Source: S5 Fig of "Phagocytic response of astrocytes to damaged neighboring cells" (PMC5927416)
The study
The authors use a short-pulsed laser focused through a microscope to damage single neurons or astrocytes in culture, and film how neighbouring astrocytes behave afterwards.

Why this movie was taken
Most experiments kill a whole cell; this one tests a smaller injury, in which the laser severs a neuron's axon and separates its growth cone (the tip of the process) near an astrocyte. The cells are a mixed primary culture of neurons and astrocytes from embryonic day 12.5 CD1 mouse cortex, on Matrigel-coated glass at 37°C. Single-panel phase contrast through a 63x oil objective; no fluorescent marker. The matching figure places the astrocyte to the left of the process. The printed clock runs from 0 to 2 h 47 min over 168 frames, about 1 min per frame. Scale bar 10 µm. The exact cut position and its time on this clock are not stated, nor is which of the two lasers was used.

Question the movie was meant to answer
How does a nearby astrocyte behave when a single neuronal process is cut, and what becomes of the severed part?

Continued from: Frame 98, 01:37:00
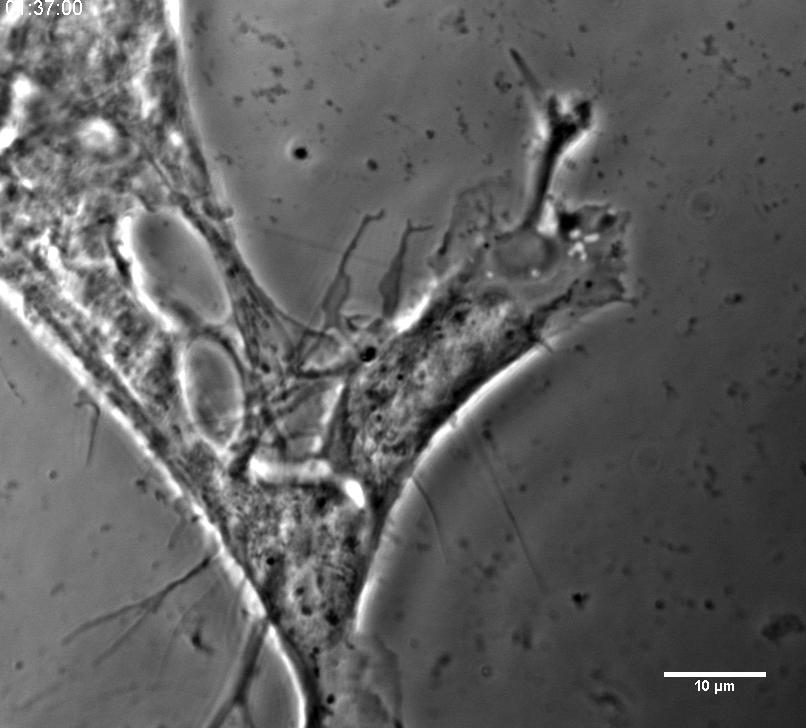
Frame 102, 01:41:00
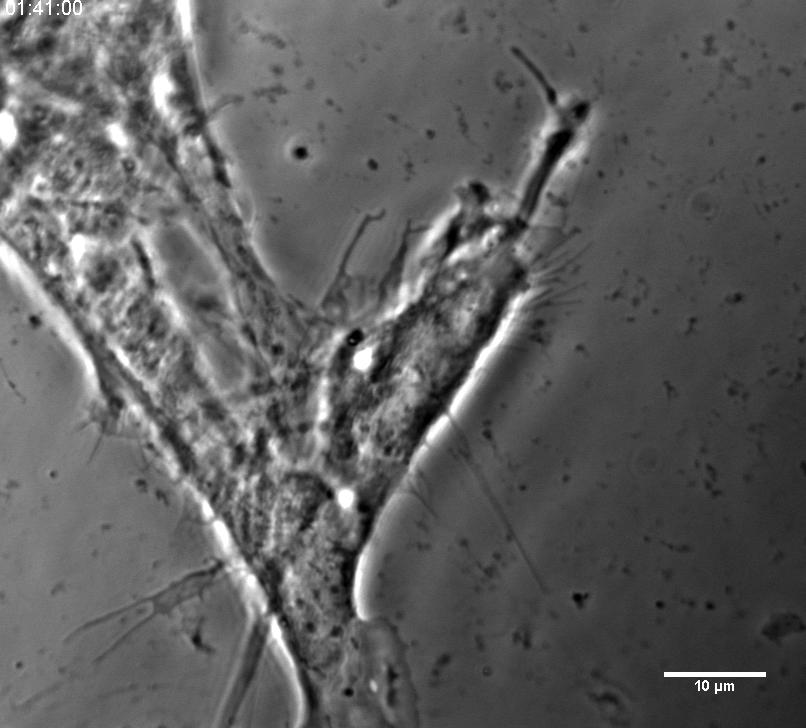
The astrocyte's spreading front collapses around its contact with the severed fragment. The lobe on the far side of the contact withdraws about 10 µm, mostly between 38 and 40 min, leaving a brush of retraction fibres, while the other lobe folds into thick ruffles. Loss of adhesion and actomyosin contraction have probably outpaced actin-driven protrusion.

The fragment stays attached to the astrocyte's blunted end, and its shaft now lines up with the process, which suggests shared tension. Its beads flatten into a thinner shaft, but the exposed length barely changes, so it is not visibly drawn in. The disc at the contact is lost by 40 min, so it either collapsed or was hidden as the front thickened; it cannot count as uptake.

Behind, the left-hand mass pulls in its outer margin by about 4 µm, and cytoplasm closes or covers much of the gaps and the bright cleft at the neck. A bright oval that appears by 38 min beside a dark bead is probably a vacuole or trapped fluid. The surviving axon's tips hold.

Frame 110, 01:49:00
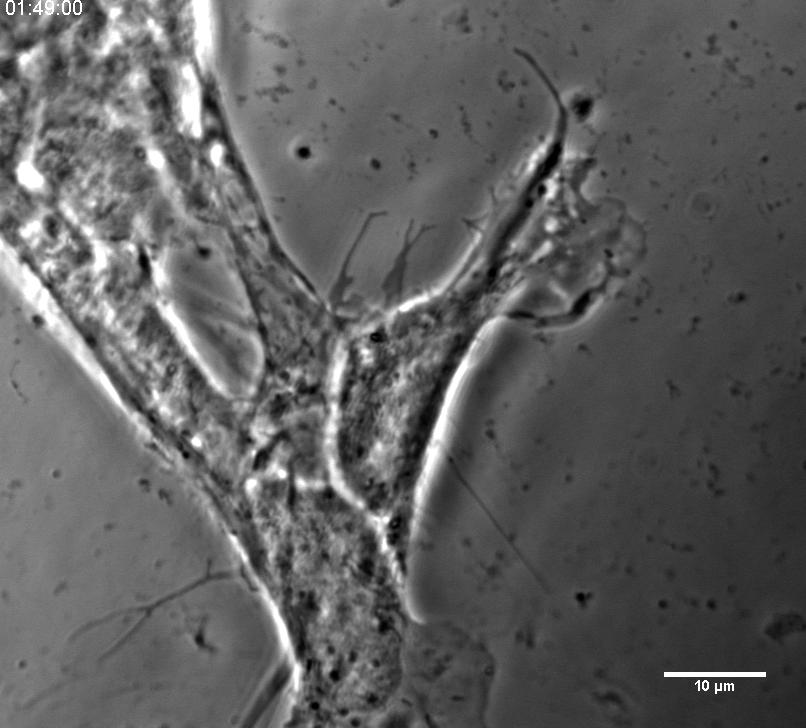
The astrocyte recovers from its collapse and sends a new front along the severed fragment. A small veil appears beside the contact at 42 min past the hour, thickens into ruffles around phase-bright vesicles by 44–46, then flattens into a ruffled fan by 49. Actin-driven protrusion has resumed, and the vesicles fit macropinosomes or fluid trapped under folds. The fragment probably provides an adhesive track, as astrocyte membrane now flanks most of its shaft. The shaft stays traceable, so this is not demonstrated engulfment. Its spike remains anchored. The dark side knob, fixed in place since the fragment first tethered there, parts from the shaft by about 45 min, left behind as the shaft is pulled inward; any thin link left is not visible.

Behind, the process tapers as its flank retreats about 5 µm, while the cell region below pushes outward and spreads a lamella. Bright seams sharpen between these regions and the left-hand mass, so what I called a neck may be several abutting cells rather than continuous cytoplasm. The larger gap reopens, so its closure was temporary. The surviving axon's tips hold.

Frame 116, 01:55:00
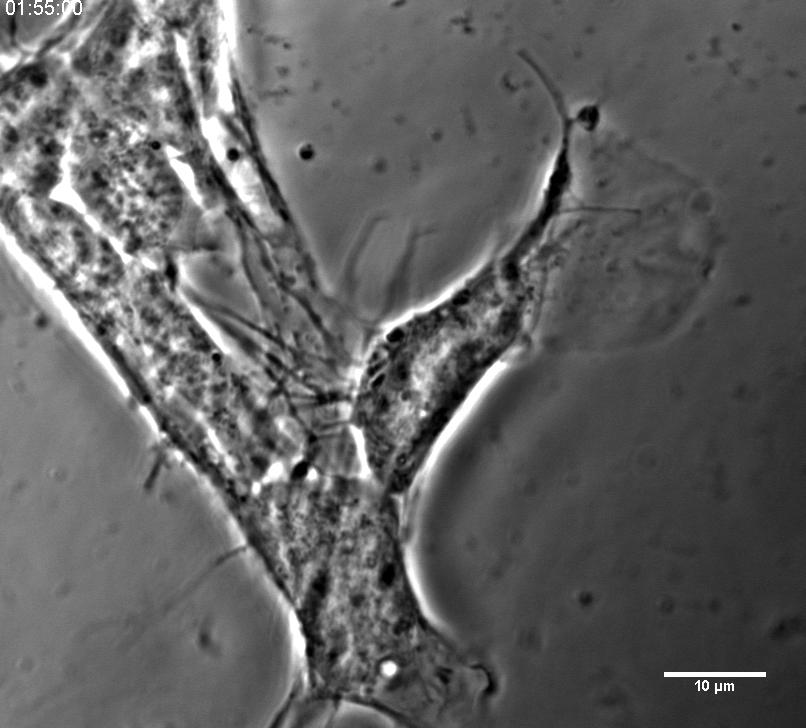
The astrocyte shifts from ruffling to strong, adherent spreading beside the severed fragment. Its folded fan flattens at about 51 min past the hour into a thin, smooth sheet and gains 6–7 µm in all between 49 and 55, as expected when actin assembly pushes a well-anchored edge. Phase-bright vesicles among the folds fade by 54, fitting macropinosomes that shrink or fluid released as the folds open.

Granular cytoplasm follows into the fan's base and along the fragment. The rear taper shortens, and a long retraction fibre kinks at 52 and disappears by 53, suggesting adhesion release under tension.

The fragment thins, and its inner shaft is lost within the granular front, so it is increasingly covered or incorporated. Its outer shaft, spike and dark knob remain outside, and in sharper focus a fine thread still seems to link the knob to the spike; complete uptake is not shown.

Sharp seams still divide the left-hand mass, supporting several abutting cells. The strands that appear across the larger gap at 55 coincide with a focus change, so they may not be new. The surviving axon's tips hold, though blurred.

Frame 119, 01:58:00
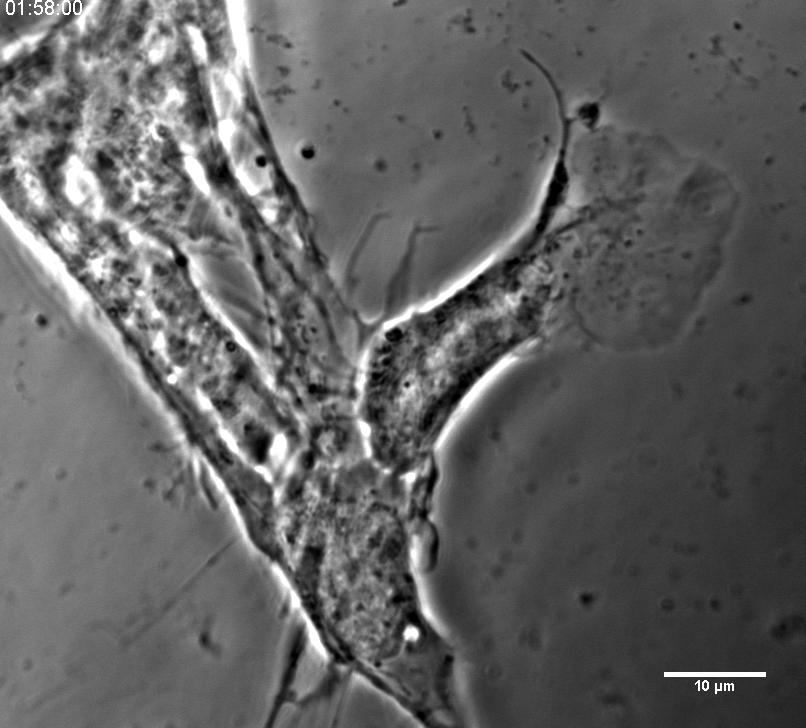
The astrocyte is consolidating its new front, turning a thin fan into an organelle-bearing leading region. The fan gains about 2–3 µm beside the fragment's outer shaft, without the earlier folding. Small dark granules, probably vesicles or mitochondria carried in by flow or along microtubules, spread into it as the granular cytoplasm advances at its base. A fine straight filament over the fan kinks by 56 min and is replaced by a thicker line by 58, either a fold or a fragment side process being repositioned.

The fragment's outer shaft, spike and bead barely move, so traction and uptake have paused.

Behind, the left-hand mass and the cell region below contract. Their outer margin moves in by 2–4 µm, and the lower lamella withdraws about 4 µm, undoing its earlier spread. Ruffles or blebs grow on its flank from 56 min, as expected when adhesion is lost under tension. Cytoplasm fills the smaller gap and narrows the larger one, though earlier closures reversed. The surviving axon's tips hold.

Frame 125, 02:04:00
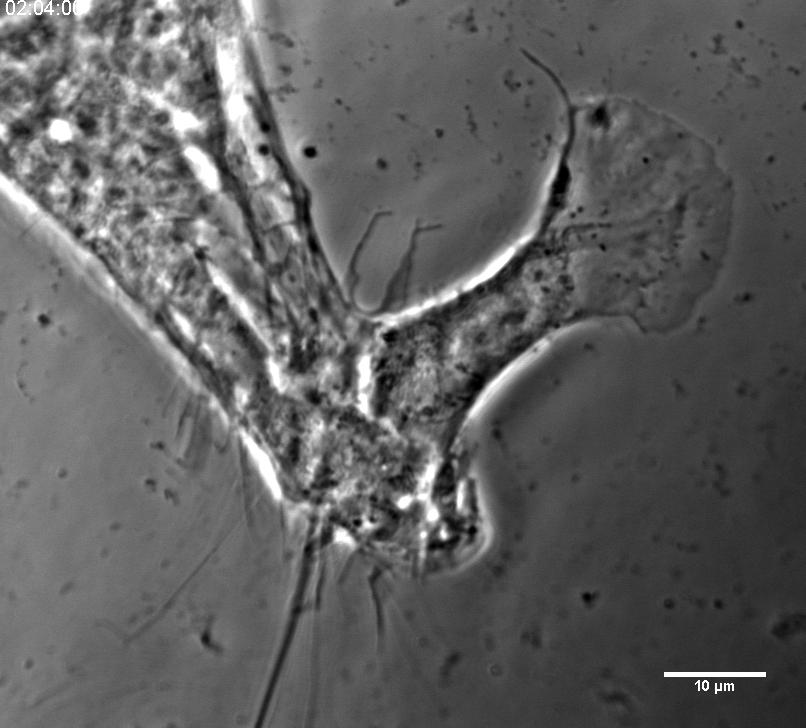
The cell region below the process releases its trailing end and snaps back. Its tapered tail still leaves the field at 2:00, comes into view at 2:01, and by 2:04 has retreated roughly 15 µm, leaving retraction fibres. Such an abrupt recoil suggests adhesions failing under actomyosin tension. Among the fibres, one thicker, straight strand was already there before the recoil and is probably the surviving axon's proximal shaft, now exposed over more than 10 µm and unbroken. The region's free flank meanwhile ruffles: folds with phase-bright vesicles appear at 2:00, a ragged veil opens by 2:02, then thickens into a compact lobe. Slack membrane and renewed actin assembly probably both contribute, with some vesicles perhaps macropinosomes.

The astrocyte's front stays adherent. Its fan advances about 3 µm along the fragment's outer shaft, and its margin passes the dark knob by 2:04, while its lower corner pulls in. The knob moves only about 1 µm, so it is probably covered or overlapped, not demonstrably ingested. The shaft and spike hold.

Sharp seams persist during the recoil, so whether this tail belongs to the same astrocyte remains unresolved. The larger gap narrows again, and the surviving axon's tips hold.

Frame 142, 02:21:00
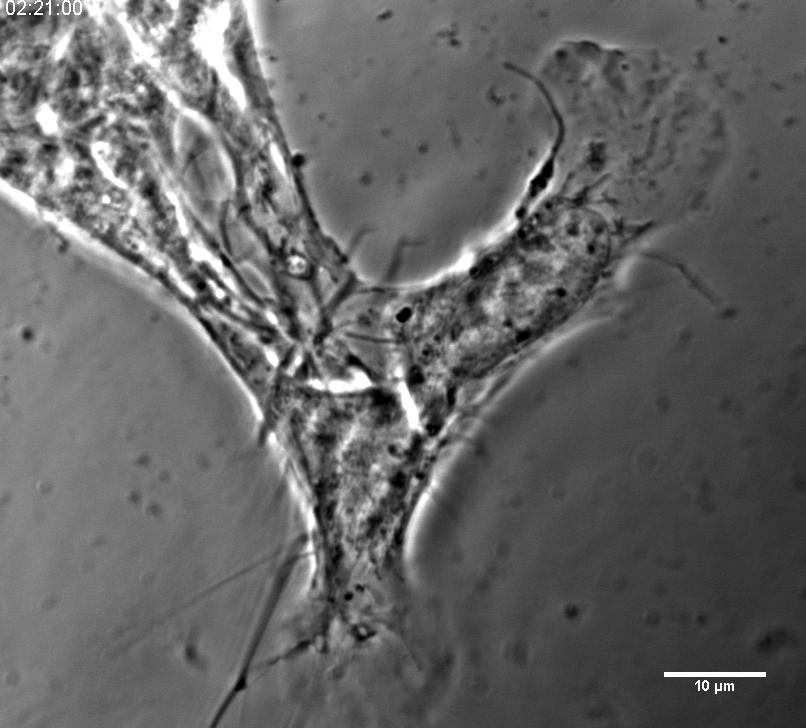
The region below the process turns its retracted end into a new front and pulls away from the astrocyte. Its flank lobe opens into a veil, while a second protrusion starts among the old retraction fibres by 2:10. The flank veil turns ragged and is gone by 2:18, while the lower one spreads into a fan and the body stretches after it, as if the two fronts compete for actin and membrane. Bright clefts now widen along the seams, strongly supporting a separate cell, probably tethered by thin bridges. Gaps in the left-hand mass expose strands that may be neurites, possibly including the surviving axon; its tips hold.

The astrocyte's fan advances about 6–7 µm past the fragment's spike while its lower corner withdraws, and granular cytoplasm follows. The covered knob stays dark and fixed until 2:11, when a ruffle folds over it. From 2:13 a round, granular, phase-bright body about 3 µm wide lies there instead and moves about 2 µm inward, then breaks into a cluster of dark granules by 2:17. This is the best hint of uptake so far, as a piece drawn into a vacuole would look like this, although retrograde flow could carry a knob on the surface. The fragment's spike and outer shaft remain outside.

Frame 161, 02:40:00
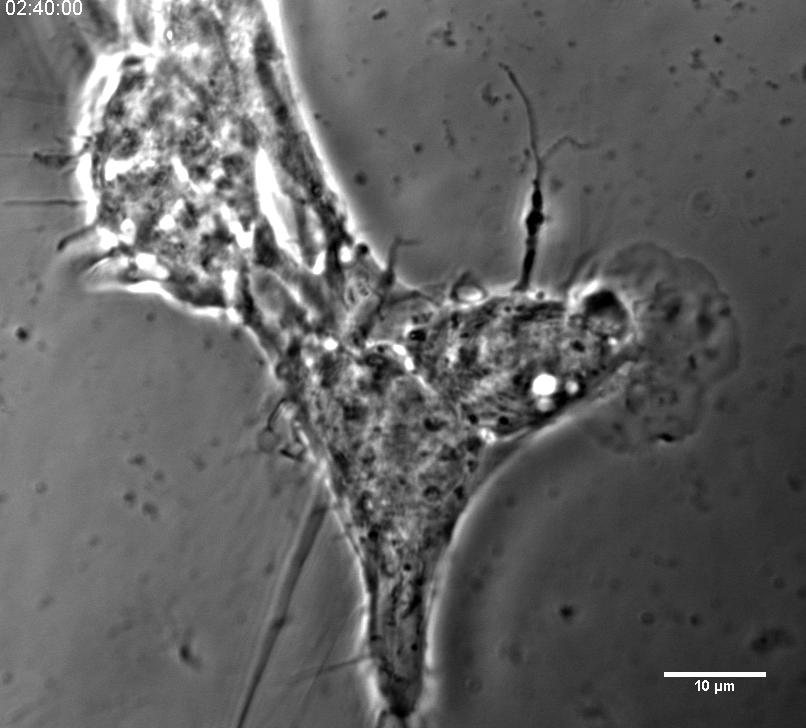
The astrocyte abandons its front over the severed fragment and builds another beside it. The old fan thins by 2:27 and withdraws by 2:34, leaving a brush of retraction fibres, while a flank ruffle from 2:27 folds up and then spreads by 2:40 into a smooth sheet facing away from the fragment. Actin assembly has probably shifted to this site. Phase-bright vesicles inside the flank by 2:34 round up and persist, fitting macropinosomes; a haloed dark disc at the new fan's base could be a vacuole or fold.

The fragment is uncovered with its spike still anchored. Its beaded shaft lengthens outside as the astrocyte's edge drops about 7 µm, suggesting stretching or release. The knob does not reappear: a cluster of dark granules, perhaps the same one, reaches the granular cytoplasm by 2:24 and merges with it, and the knob's old place is bare once the front withdraws. The astrocyte has probably taken up this small piece or carried it off.

The left-hand mass pulls in its rear by at least 9 µm, leaving taut fibres and folded membrane, as expected of contractile detachment. The region below lengthens into a taper, but the clefts beside it largely close, weakening my claim that it was pulling away. The mass also covers one of the surviving axon's two tips by 2:37.

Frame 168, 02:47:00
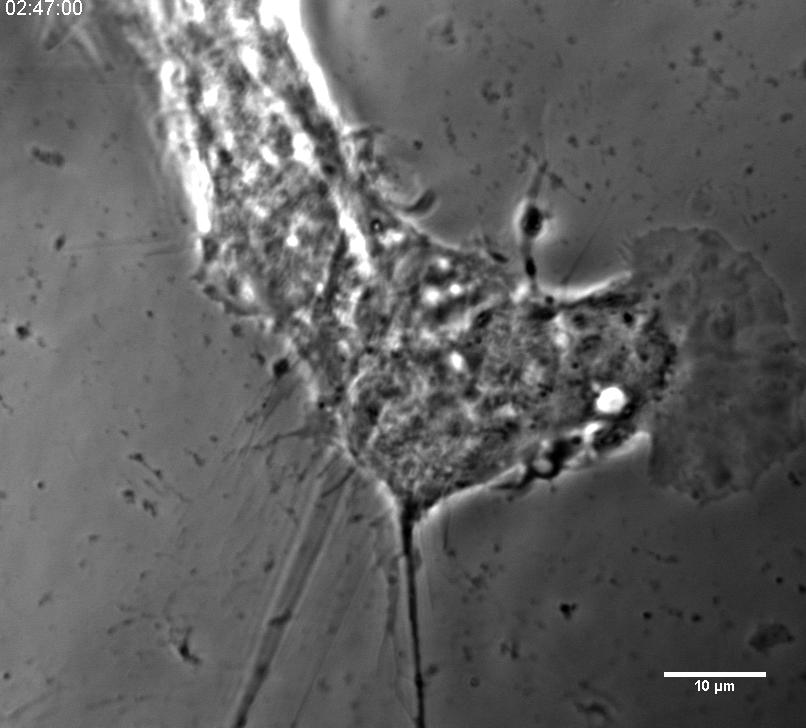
The astrocyte is now moving away along its new front while the rear regions follow. The fan ruffles at 2:41, then flattens and spreads at least 6 µm farther from the fragment. The granular cytoplasm advances about 4 µm behind it, carrying the bright vesicle along. The haloed dark disc is gone by 2:41, favouring a fold over a vacuole.

The lower taper retracts about 20 µm, fastest by 2:44, leaving one taut fibre, and the left-hand mass pulls in its rear by about 11 µm. Contraction with adhesion release probably drives both. The seam beside the process fades as the regions compact together, further weakening my separate-cell claim, though overlap could hide a boundary. Flank ruffles near the fragment flatten by 2:47, leaving phase-bright vesicles, probably macropinosomes. The surviving axon's last visible tip is lost under these ruffles by 2:43, whereas its probable proximal shaft still runs unbroken into the mass, so the axon may be covered rather than destroyed.

The fragment's spike shortens or fades and its exposed shaft swells into a rounded, haloed bead, perhaps early degeneration. At the movie's end it is still partly outside: the astrocyte contacted and temporarily covered it, and complete engulfment was never shown.

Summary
A neuron's growth cones need transport from the cell body, but their local actin machinery can work alone. The far branch was whole through 6 min, a thin beaded strand at 7 and parted by 8. Its severed tip rounded yet stayed motile, repeatedly extending and withdrawing arms without fixed polarity, tethered by a knob. The neighbouring astrocyte, already advancing before the cut, crossed the surviving branch by 42 min and overran the remnant by about 77 min. Actin-driven protrusion, adhesion and contraction of the rear probably drove this. Its lamella reached the severed tip at 1:28, surrounded the arm's end by 1:31, ruffled around vesicles by 1:37, then collapsed by 1:41. It spread again along the fragment by 1:55, covered the knob by 2:04 and passed the spike by 2:21. That front withdrew by 2:34, re-exposing the shaft and spike but not the knob, and a new fan faced away by 2:47. Other cells probably joined the mass. The surviving axon's tips held in place until covered, one by 2:37 and the other by 2:43. A shaft that is probably its proximal part remained unbroken to the end, but continuity under the cells is unclear.

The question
Partly answered. A nearby astrocyte extended over the injured site, contacted the severed growth cone (1:28–1:34), folded membrane around it (1:37) and covered much of its shaft (1:55–2:21). The severed part survived as a motile fragment for well over an hour, then thinned and beaded. Its small knob was probably taken up or carried off between 2:12 and 2:33, but the shaft remained partly outside at 2:47, so complete engulfment is not shown. Phase contrast cannot fully separate uptake from covering. Attraction to the injury is also unproven, because the astrocyte was advancing before visible severing, there is no uncut control, and the final fan left the fragment.

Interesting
1. The severed growth cone reversed direction repeatedly (for example 0:21–0:42 and 1:10–1:25). Local actin and energy may suffice for motility, while polarity needs microtubules or the cell body. The motility is clear; the cause is a guess. Test: image EB3, LifeAct and an ATP sensor after cutting.

2. The astrocyte's neck appeared to drag the surviving axon's shaft and fork while the tips stayed anchored (1:13–1:28), and the probable proximal shaft also shifted several micrometres with the mass by 1:58. Glial pulling could reshape or stress uninjured branches. Displacement is fairly certain; force transfer is moderately so. Test: label both cells, use traction-force microscopy and inhibit myosin II or cell–cell adhesion.

3. The fragment's knob held its place from 0:39 to 2:10. After the fan covered it, a granular round body lay there (2:13–2:16) and moved inward, and the place was bare when the front withdrew (2:33 on). This could be piecemeal phagocytosis; removal is fairly certain, internalisation only likely. Earlier vesicles (1:35–1:46) and the disc at the arm's end (1:33–1:39) are weaker evidence, since similar vesicles formed elsewhere and the disc vanished. Test: fluid-phase dextran, a pH-sensitive label on the neuron, 3D imaging, and EIPA or MEGF10/MERTK loss.

